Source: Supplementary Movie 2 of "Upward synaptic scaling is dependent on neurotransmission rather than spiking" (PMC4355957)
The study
The authors grow dissociated cortical cells from embryonic day 18 rats (neurons and astrocytes together) on multielectrode arrays, and ask whether spiking or AMPA-type glutamate transmission sets the strength of excitatory synapses over 24 h. They use drugs, electrode recording, light stimulation and patch clamp.

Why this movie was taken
To compare calcium activity under the drugs used in one set of experiments. Cells are loaded with the red-shifted calcium dye Rhod-3 (brighter when calcium rises), imaged on an upright light microscope with an EMCCD camera, and shown in greyscale after background subtraction, so unchanging structures are largely removed. One culture is shown in a single panel, in successive labelled sections: control (no drug), then TTX (blocks voltage-gated sodium channels, hence spikes), then TTX + CTZ (CTZ, cyclothiazide, prolongs AMPA receptor opening and raises spontaneous transmitter release). Playback is in real time; frame interval and scale are not given.

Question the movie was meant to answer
What calcium signals, if any, are seen in each condition, and how do they compare in number, size, location and synchrony?

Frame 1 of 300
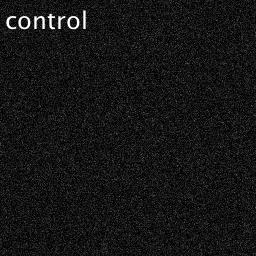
The drug-free network is at rest in this first frame: no soma, dendrite or astrocyte shows Rhod-3 signal above the noise. Background subtraction hides cells at steady calcium, so the blank field means no calcium change, not an absence of cells.

The culture contains cortical neurons, excitatory and inhibitory, wired to one another on a layer of astrocytes. When a neuron spikes, voltage-gated calcium channels open and calcium floods its soma and dendrites. Glutamate released at its terminals opens AMPA receptors on its partners, and the resulting depolarization relieves the magnesium block of NMDA receptors, which admit calcium at the synapse. Because this excitation is recurrent, cultures like this typically fire in brief network-wide bursts separated by seconds of silence, and this frame probably falls in such a gap, although a single frame cannot show that.

The drugs will separate the two processes. TTX should abolish spikes and with them any synchronous, cell-filling calcium rises, leaving only spontaneous vesicle release. Adding CTZ strengthens that residual AMPA transmission without restoring sodium spikes, so the test is whether calcium signals then return and, if so, whether they stay local and unsynchronized or spread through whole cells and the network.

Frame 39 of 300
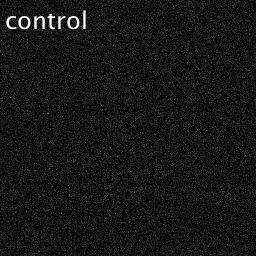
The drug-free network stays silent through frame 39: no soma, dendrite or astrocyte raises its Rhod-3 signal above the noise. That makes the quiet of the first frame a sustained state and fits a gap between network bursts, though no burst has yet been seen to confirm it.

Spikes are not blocked here, so the silence probably reflects a network below the threshold for recurrent excitation. After a burst, depleted vesicle pools and slow potassium currents typically hold cultured neurons down until transmission and excitability recover. Vesicles are presumably still being released one at a time, but each opens too few AMPA and NMDA receptors to give a calcium rise detectable here. Isolated single spikes could also be missed. Silence alone therefore cannot yet distinguish control from TTX; that comparison needs a control burst.

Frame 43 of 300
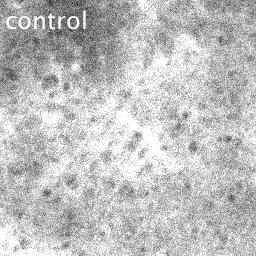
The network fires its first burst: calcium rises across the whole culture almost at once. Rhod-3 is still at noise level at frame 41, reaches about a quarter of its peak at 42 and over nine tenths at 43. Every region reaches nearly the same fraction of its own peak at 42, so no wavefront crosses the field and recruitment is faster than the frame interval resolves. This supports the earlier reading of the silence as a gap between bursts.

Probably a few neurons crossed threshold and recurrent AMPA excitation ignited the rest, with spikes carrying the signal along axons and calcium entering through voltage-gated channels and NMDA receptors. Astrocyte calcium waves are typically slower and spread cell to cell, so they fit this onset poorly.

The signal is mostly a continuous mesh, probably overlapping dendrites and axons plus out-of-focus light. Scattered round, soma-sized patches are dimmer, but they brighten in step with the mesh rather than lagging it. They may be unresponsive cells seen through active neurites, although cell bodies that fill later are not excluded. One region also rises less, with the same timing, perhaps because neurites are sparser there. Only the brightest patches saturate.

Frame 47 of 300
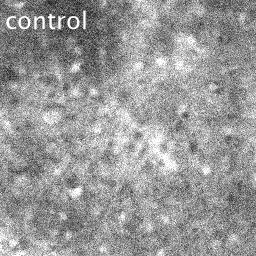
The burst peaks at about frame 44 and the network then begins to clear its calcium, with cell bodies trailing the neurites. The diffuse Rhod-3 mesh, probably thin neurites, falls to about 70% of its peak by 47, while the round, soma-sized spots keep about 80%. Thin processes have much membrane for little volume, so pumps and sodium-calcium exchangers empty them quickly; cell bodies typically hold calcium longer. Many of these somata barely differed from their surroundings at 43 and gain contrast until about 46, so their calcium may also rise later than the mesh. Light from overlying neurites and saturation in some somata blur that distinction.

The synchronous decline suggests that spiking has stopped or slowed everywhere, probably through vesicle depletion, calcium-activated potassium currents and inhibition, though calcium outlasts spikes and cannot time their end.

Most of the dim round patches seen at onset are still dim at 47, which weakens the idea that they were slowly filling cell bodies. They are more likely cells that did not join the burst, perhaps glia or silent or poorly loaded neurons. The persistent bright spots are probably the neuronal somata that fired.

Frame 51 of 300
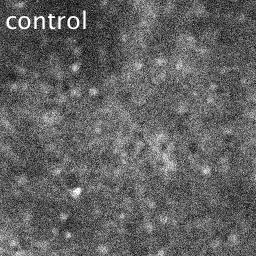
The network keeps clearing the calcium of its single burst, and nothing re-ignites it. From frame 47 to 51 the Rhod-3 signal of the neurite mesh falls smoothly everywhere, with no second rise, so recurrent excitation has probably stopped while pumps and exchangers extrude calcium and mitochondria and the ER take some up. The fall is slow beside the one- to two-frame rise: channels admit calcium far faster than transporters remove it, and dye binding slows the decay further.

The somata also dim, but less than the mesh, leaving dozens of separate round cells, as expected if volume sets clearance. One cell stays much brighter than the rest; it may have fired more, loaded more dye or cleared poorly, and saturation could hide some of its decline. Most of the dim patches are merging with the fading surroundings rather than brightening late, which further supports cells that did not join the burst.

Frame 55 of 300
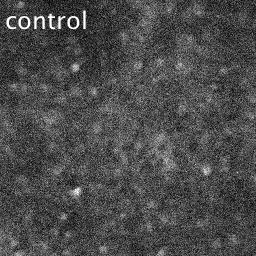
The network is well into the decay of its burst, with calcium falling everywhere but still clearly raised. The Rhod-3 signal of the neurite mesh drops from about 40% of its peak at frame 51 to 28% at 55. The fall is not quite smooth: after steady losses to 53 it nearly stalls across the whole culture until 55. A brief, weak return of firing could add calcium this way, but so could an uneven frame interval, and the mesh does not actually rise. Otherwise pumps and exchangers continue to remove the load.

The somata differ in brightness and in how fast they fade. Many sink toward their surroundings, while a few, including the brightest cell, remain distinct. These cells look similar in size to their fading neighbours, so volume alone, the earlier explanation, cannot account for the spread. They probably differ in calcium load, native buffers, extrusion or dye loading; continued firing in a few cells is possible, but none shows a sustained fresh rise.

Broader hazy patches, perhaps out-of-focus cells or dense neurites, fade too. No delayed wave spreads between cells, so nothing yet points to an astrocyte response following the burst.

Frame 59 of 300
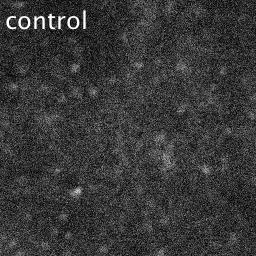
The network remains quiet between bursts and keeps clearing calcium at a steady pace, though much of it is still there. From frame 55 to 59 the Rhod-3 signal of the neurite mesh falls from 28% to 18% of its peak, and the slowing of the previous few frames gives way to renewed decline with no new rise in any cell. Pumps and exchangers are probably still working on the excess, while vesicle pools and excitability recover unseen, since this dye reports neither.

The remaining somata fade in place without flickering on again, which favours slow clearance of calcium from the one burst over continued firing, although steady low-rate spiking could look similar. The brightest cell and two other conspicuous somata each lose roughly a sixth to a quarter of their contrast, so the brightest stays prominent mainly because it started with more signal. A larger calcium load, heavier dye loading or both would explain that. A dense hazy patch near the centre of the culture also lingers, shrinking rather than spreading, so it gives no sign of an astrocyte wave.

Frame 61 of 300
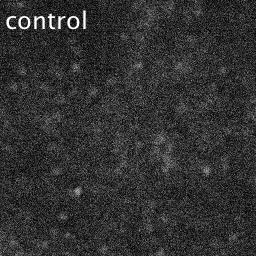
The network stays in its quiet interval and goes on removing the burst's calcium; no cell fires a new detectable transient from frame 59 to 61. The Rhod-3 signal of the neurite mesh slips from about 18% to 14% of its peak, and the dense patch near the centre of the culture fades in place without spreading to its neighbours.

The brightest soma continues the decline that began several frames earlier. That weakens the idea of sustained firing in this cell and fits slow extrusion of a large or heavily buffered calcium load, with saturation no longer hiding the fall. A second soma, beyond the central patch, changes so little over these two frames that its slow decline is hidden in the noise, so its small frame-to-frame changes are not evidence of renewed spiking. Cells still retain different amounts of calcium, even though the burst began almost synchronously.

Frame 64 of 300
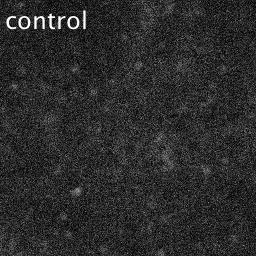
The network remains silent between bursts and continues clearing calcium. From frame 61 to 64 no cell shows a new Rhod-3 rise. The neurite mesh keeps about a tenth of its peak and the somata about a sixth, so many cell bodies remain discernible but faint.

The soma beyond the central patch now fades more clearly, continuing a slow decline that fits extrusion better than low-rate spiking. The brightest soma also dims but remains the most distinct, so cells still differ in how much calcium they retain. The dense central patch also weakens without spreading. It is probably residual calcium in clustered cells or neurites, though a weak, local astrocyte contribution cannot be excluded.

This tail now lasts about twenty frames past the peak, so calcium throughout the culture long outlives the one- to two-frame burst onset.

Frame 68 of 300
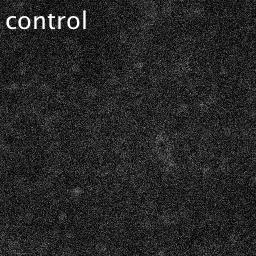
The network is approaching resting calcium but has not reached it, and it still shows no second burst. From frame 64 to 68 no soma or stretch of neurite mesh gains Rhod-3 signal beyond the flicker between neighbouring frames. The mesh falls to about 8% of its peak and the somata to about an eighth, low enough that many are hard to pick out in a single frame.

The brightest soma is clearly weaker by 68 but still distinct, and the soma beyond the central patch also remains above the noise. Both fade gradually, as expected if extrusion continues without fresh spike-driven entry. The central patch thins in place and recruits no neighbours, again giving no sign of an astrocyte wave.

Low calcium does not show that the network is ready to fire again. Vesicle refilling and the decay of potassium currents probably set that, and the dye reports neither.

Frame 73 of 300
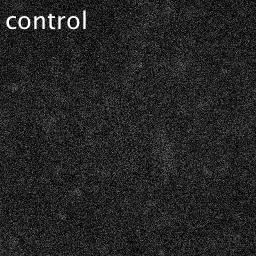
The network stays silent and its neurons go on unloading the burst's calcium; between frames 68 and 73 no cell fires a detectable new transient. The brightest soma weakens steadily and is faint in single frames by 73, but it still stands above its surroundings, as does the soma beyond the central patch. The patch itself thins without spreading.

The decline is slowing in the culture as a whole: the Rhod-3 signal of the mesh barely falls over these frames, staying near 8% of its peak. A slow residue after the fast phase is expected when pumps work on a small excess, or when mitochondria return calcium they took up, and the dye cannot tell these apart.

About thirty frames after the peak, none of the cells has kept firing visibly on its own. Control activity so far is one synchronous, culture-wide event followed by quiet, with no isolated local signals detected, although single-synapse calcium entry could easily lie below this noise.

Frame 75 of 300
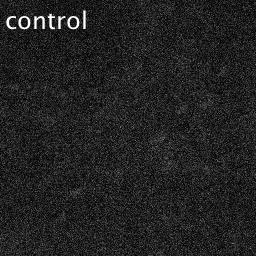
The network stays quiet, and a small excess of calcium still lingers across the culture. From frame 73 to 75 no cell fires a detectable transient. The neurite mesh keeps about 7% of its peak Rhod-3 signal, and the central patch and a few somata, including the brightest, remain above it, though they flicker in single frames. Two faint soma-sized spots beside the central patch look slightly clearer at 75, but they are too weak to count as renewed spiking or a local synaptic event.

The persistence of these traces at the same sites from frame to frame shows residual calcium rather than noise, probably the slow phase of extrusion or gradual release from mitochondria that took calcium up during the burst; the dye cannot separate these. Because the traces neither grow nor spread to neighbouring cells, they still give no evidence of an astrocyte wave or of recurrent excitation restarting.

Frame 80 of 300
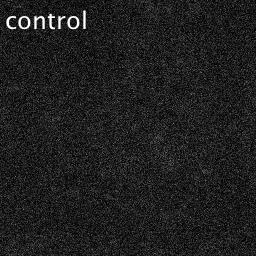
The network stays silent and its calcium keeps settling; no cell fires a detectable transient from frame 75 to 80. The two faint soma-sized spots beside the central patch, slightly clearer at 75, sink instead of growing, so they did not mark renewed spiking. A weak spot on the far side of the patch shows at 76 and again at 80; it sits on the slowly clearing soma there, so it is residual calcium flickering in and out of the noise rather than a synaptic event.

The neurite mesh still holds about 5% of its peak Rhod-3 signal. The central patch, the brightest soma and a soma near the edge of the field remain slightly above it. The edge soma clears about half as fast as most, so cells do differ in extrusion, buffering or late release from mitochondria, beyond differences in load.

Because spikes are still possible in control, this quiet shows that the network does not visibly re-excite itself for at least 35 frames after the burst peak. It probably awaits recovery of release and excitability, or a chance coincidence of spikes large enough to ignite it.

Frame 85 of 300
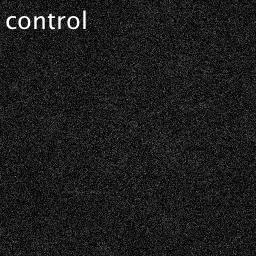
The network stays silent between bursts and is close to resting calcium, but a thin residue of the burst remains. From frame 80 to 85 no soma or neurite fires a detectable transient. The neurite mesh still carries about 4% of its peak Rhod-3 signal, too little to see clearly in single frames, yet it keeps the spatial pattern of the burst. The central patch and the slowest somata stay slightly above it. The spot on the far side of the patch also fades without growing, as a clearing soma should.

Extrusion is therefore still finishing about forty frames after a rise that took only one or two. So long a tail probably includes late release from mitochondria or slow pumping of a small excess. The patch fades in place, without spread, leaving no sign of an astrocyte wave. Single spikes or single-synapse events could lie below the noise.

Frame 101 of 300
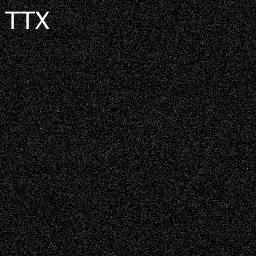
The neurons are now in TTX and start this section at rest. No soma, neurite or astrocyte fired a detectable transient in the rest of control, from frame 85 to 100, and none has raised its Rhod-3 signal at 101. Control itself ended with about 3% of the burst's signal still spread over the culture in the burst's own pattern. It gave one culture-wide burst in 100 frames, with no second burst for more than 50 frames after the peak.

TTX plugs the sodium channel pore, so terminals should release only spontaneous single vesicles, and AMPA currents should no longer trigger spikes that recruit the network. One silent frame cannot show this, because control neurons were equally quiet between bursts; the test is whether silence outlasts control's gaps. The field darkens at the section change because a separate recording, with its own background subtracted, replaces the last of the burst's tail. The new level matches control before its burst, so it is not evidence that TTX lowered resting calcium.

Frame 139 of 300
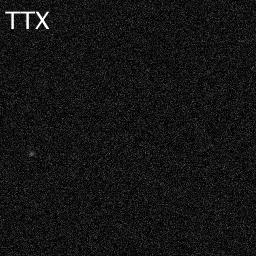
With TTX blocking spikes, the network stays silent, but one small site slowly raises its calcium on its own. It first shows a trace of Rhod-3 signal around frames 107 to 112, climbs gradually through the 120s and is clearly above the noise by 133 to 139, while the rest of the culture stays essentially at rest. This is the first isolated signal that stands out in the movie, and nothing around it is recruited, as expected if there are no sodium spikes to carry excitation to partners.

The source is uncertain. Calcium entry through NMDA receptors after spontaneous release usually rises within tens of milliseconds, whereas this rise builds over about thirty frames, far slower than the control burst's one or two. That fits better with release from internal stores, perhaps in an astrocyte, which TTX does not block; slowly summing synaptic or calcium-channel entry remains possible.

No burst occurs in these frames. Still, 38 burst-free frames are no longer than control's quiet gaps and do not yet prove that TTX abolished bursting.

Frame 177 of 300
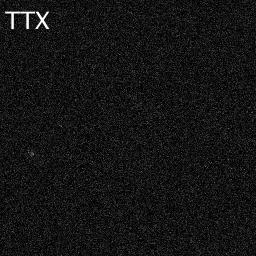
With spikes blocked, the network stays silent while local calcium signals come and go on their own. The compact site strengthens to a maximum at about frames 145 to 158, then fades to roughly half by 177. A second, much fainter site at the very edge of the field rises to a brief maximum near 150 and is gone by about 175. Neither recruits neighbours.

The compact site's Rhod-3 signal has now lasted about 65 frames, which makes a single miniature synaptic event very unlikely, since such calcium typically clears within a second or less. It better fits prolonged store release, perhaps in an astrocyte process or small cell, or entry into a compartment that extrudes poorly. In striatal slices, slow store-dependent transients lasting many seconds occur in both astrocytes and probable neurons and persist in TTX or with AMPA and NMDA receptors blocked (PMC3893197), so the signal need not be synaptic or glial. A shifting dye-filled particle could also mimic it after background subtraction.

The culture has now gone about 76 frames without a burst, longer than either quiet stretch seen in control. This strengthens the case that TTX abolished bursting by removing spikes, although control's full interburst interval was never recorded. Miniature release presumably continues, but it raises no widespread calcium signal detectable here.

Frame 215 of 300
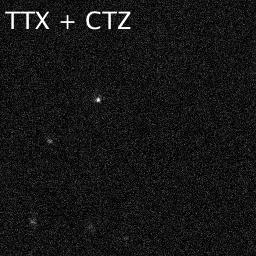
With spikes still blocked, CTZ has not brought back network bursts, but calcium is now raised at several separate sites. TTX alone ended after 99 frames without a burst, its compact site still faint. From the first TTX + CTZ frame, 200, one compact site is strongly bright and three others are weaker but clear. A fifth, faint at first, grows steadily to 215, and the brightest also strengthens a little while one of the others begins to fade. The neurite mesh between them remains at rest.

CTZ enhances AMPA receptor currents and spontaneous glutamate release (PMC11213567), so each event should depolarize a dendrite for longer and admit more calcium through NMDA and voltage-gated channels. That could produce more local signals without sodium spikes to spread them. However, most of these sites are already bright at 200 and change slowly, which resembles sustained calcium elevation, in small cells or astrocytes perhaps, more than brief single-vesicle events. Their onset falls outside the frames and background was probably subtracted separately; a few spots even lie below background, as if those cells had higher calcium in the reference image. CTZ cannot yet be credited with starting the bright ones.

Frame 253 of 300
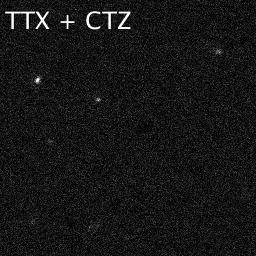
With spikes still blocked, individual sites raise and lower their calcium independently, and the network does not burst. A new site emerges around frame 222, climbs to a maximum near 240 and is still bright at 253; a second, far across the culture, emerges around 235 and is still rising toward 250. Meanwhile the site that was brightest at 215 fades gradually, as do most of the weaker ones. The site that was growing at 215 peaks near 225 and is almost gone by 253, and two fainter ones at the edge of the field rise and fall. Nothing between them lights up, as expected without sodium spikes to recruit partners.

These fresh onsets show that separate background subtraction cannot explain all the CTZ-section signals. Active sites now clearly outnumber the one compact and one faint site seen in TTX alone, which is consistent with CTZ enhancing AMPA transmission, though one short sequence cannot prove it. Rises over 15 to 20 frames and slow decays fit single-vesicle events poorly. Store release, perhaps in astrocytes, or prolonged depolarization summing many vesicles in a dendrite or small cell is more likely, and Rhod-3 cannot tell these apart.

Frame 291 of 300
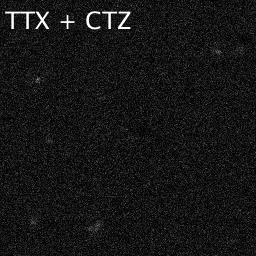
With spikes still blocked, separate sites keep raising and clearing calcium on their own schedules, and the network still does not burst. The brightest site at frame 253 loses Rhod-3 signal steadily and is faint by 291. As its core fades, short extensions beside it brighten between about 262 and 280, as if calcium were rising later in that cell's processes. Its compact neighbour toward the centre of the culture is nearly gone by 280, while the site far across the culture loses about a third. Meanwhile a hazy patch that was faintly raised since the start of CTZ gains a brighter part on one side, strengthening slowly to about 282, and another faint patch appears near the far site at about 279.

Opposite changes at the same time argue against a shared drive or drifting background. The hazy patch's rise over about 30 frames is far slower than the control burst and strengthens the case for store release, perhaps in an astrocyte, at that site. The compact sites could still be dendrites summing prolonged AMPA input.

Control thus gave one synchronous, culture-wide burst, TTX alone one clear local site and one faint one, and TTX + CTZ many unsynchronized ones. CTZ may therefore increase local calcium signals without restoring network firing, though brief synaptic events could be missed here.

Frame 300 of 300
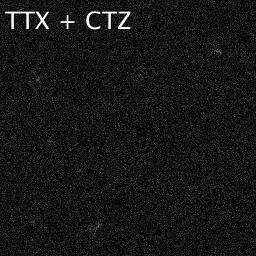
With spikes still blocked, the network ends the movie without a burst, and its local sites mostly clear calcium. From frame 291 to 300 two compact sites lose Rhod-3 signal gradually, and the faint patch beside the far site sinks toward noise. The far site and the broad hazy patch persist, only slightly weaker at 300. One very faint, diffuse patch strengthens over these last frames in an area that had been quiet, and it is probably another slow local onset, cut off by the end of the movie.

No site recruits a neighbour. Extrusion probably now exceeds entry or store release at the fading sites, while the hazy patch, whose brighter part has been raised for about 50 frames, still fits prolonged store release better than single-vesicle input. Most of the CTZ sites lie on or beside round patches that stayed dim in the control burst, assuming the field did not move much, so many responders are probably not the neurons that fired together.

Across the movie, removing spikes ended the detected culture-wide synchrony, and CTZ did not restore it. The extra local signals under CTZ are consistent with enhanced AMPA transmission, but one culture treated in sequence cannot establish cause or identify the responding cells.

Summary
Recurrent AMPA excitation links these neurons, so spikes in a few can recruit the rest, with calcium probably entering through voltage-gated channels and NMDA receptors. In control, the network was silent to frame 41, then fired one culture-wide burst that rose within one to two frames, with the same timing everywhere, and peaked near frame 44. The neurite mesh fell first, to 28% of its peak by 55 and 8% by 68; somata trailed it. A residue of a few percent, in the burst's own pattern, was still present when control ended at frame 100. No second burst followed.

With TTX (frames 101 to 199), spikes should be blocked, and no burst occurred. One compact site raised its calcium slowly from about 107, peaked near 145 to 158 and was still faint at 199; a much fainter one at the field's edge peaked near 150. With CTZ added (from 200), at least ten separate sites rose and fell independently, with fresh onsets near 222 and 235. Bursting did not return by frame 300. Frames cannot be converted to seconds because the interval is not given.

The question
Control shows one large, synchronous event filling neurites and many somata across the culture (frames 42 to 55, with a tail to 100). TTX shows no burst, one confined site and one faint one (frames 107 to 199). TTX + CTZ shows many scattered, unsynchronized sites (frames 200 to 300), most of them weak and one strong, all tiny in extent beside the control burst.

The movie answers clearly for the contrast in synchrony and extent within these clips. It answers only partly for number and cause: there is one burst, one culture and one short section per drug, with no washout. Brief synaptic events could lie below the noise, and the separate background subtraction limits comparison of amplitudes; a few CTZ spots lie below background, so cells active in the reference image may be miscounted.

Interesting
First, the local signals without spikes last tens of frames and build over 15 to 40. They probably reflect store release, in astrocytes or neurons, or summed synaptic input, rather than single vesicles; confidence is moderate on duration, low on source. In striatal slices, slow store-dependent transients occur in both cell types and persist in TTX or with AMPA and NMDA receptors blocked (PMC3893197). Block AMPA and NMDA receptors, or deplete stores with thapsigargin, then stain for MAP2 and GFAP.

Second, somata of similar size clear the burst's calcium at different rates (frames 54 to 85): most decay to a third in about 8 to 15 frames, one near the field's edge in about 25. They may differ in calcium load, buffers or extrusion; the spread is clear, its cause is not. Patch identified cells, fire equal spike trains and use a ratiometric dye, which corrects for loading.

Third, many round, soma-sized patches stay dim through the burst (frames 43 to 47), and the later local sites tend to fall on or beside such patches, assuming the field stayed nearly registered. The slow responders may therefore be glia or silent neurons rather than burst-firing cells; confidence is low to moderate. Stain the same field afterwards, and test loading with a calcium ionophore.

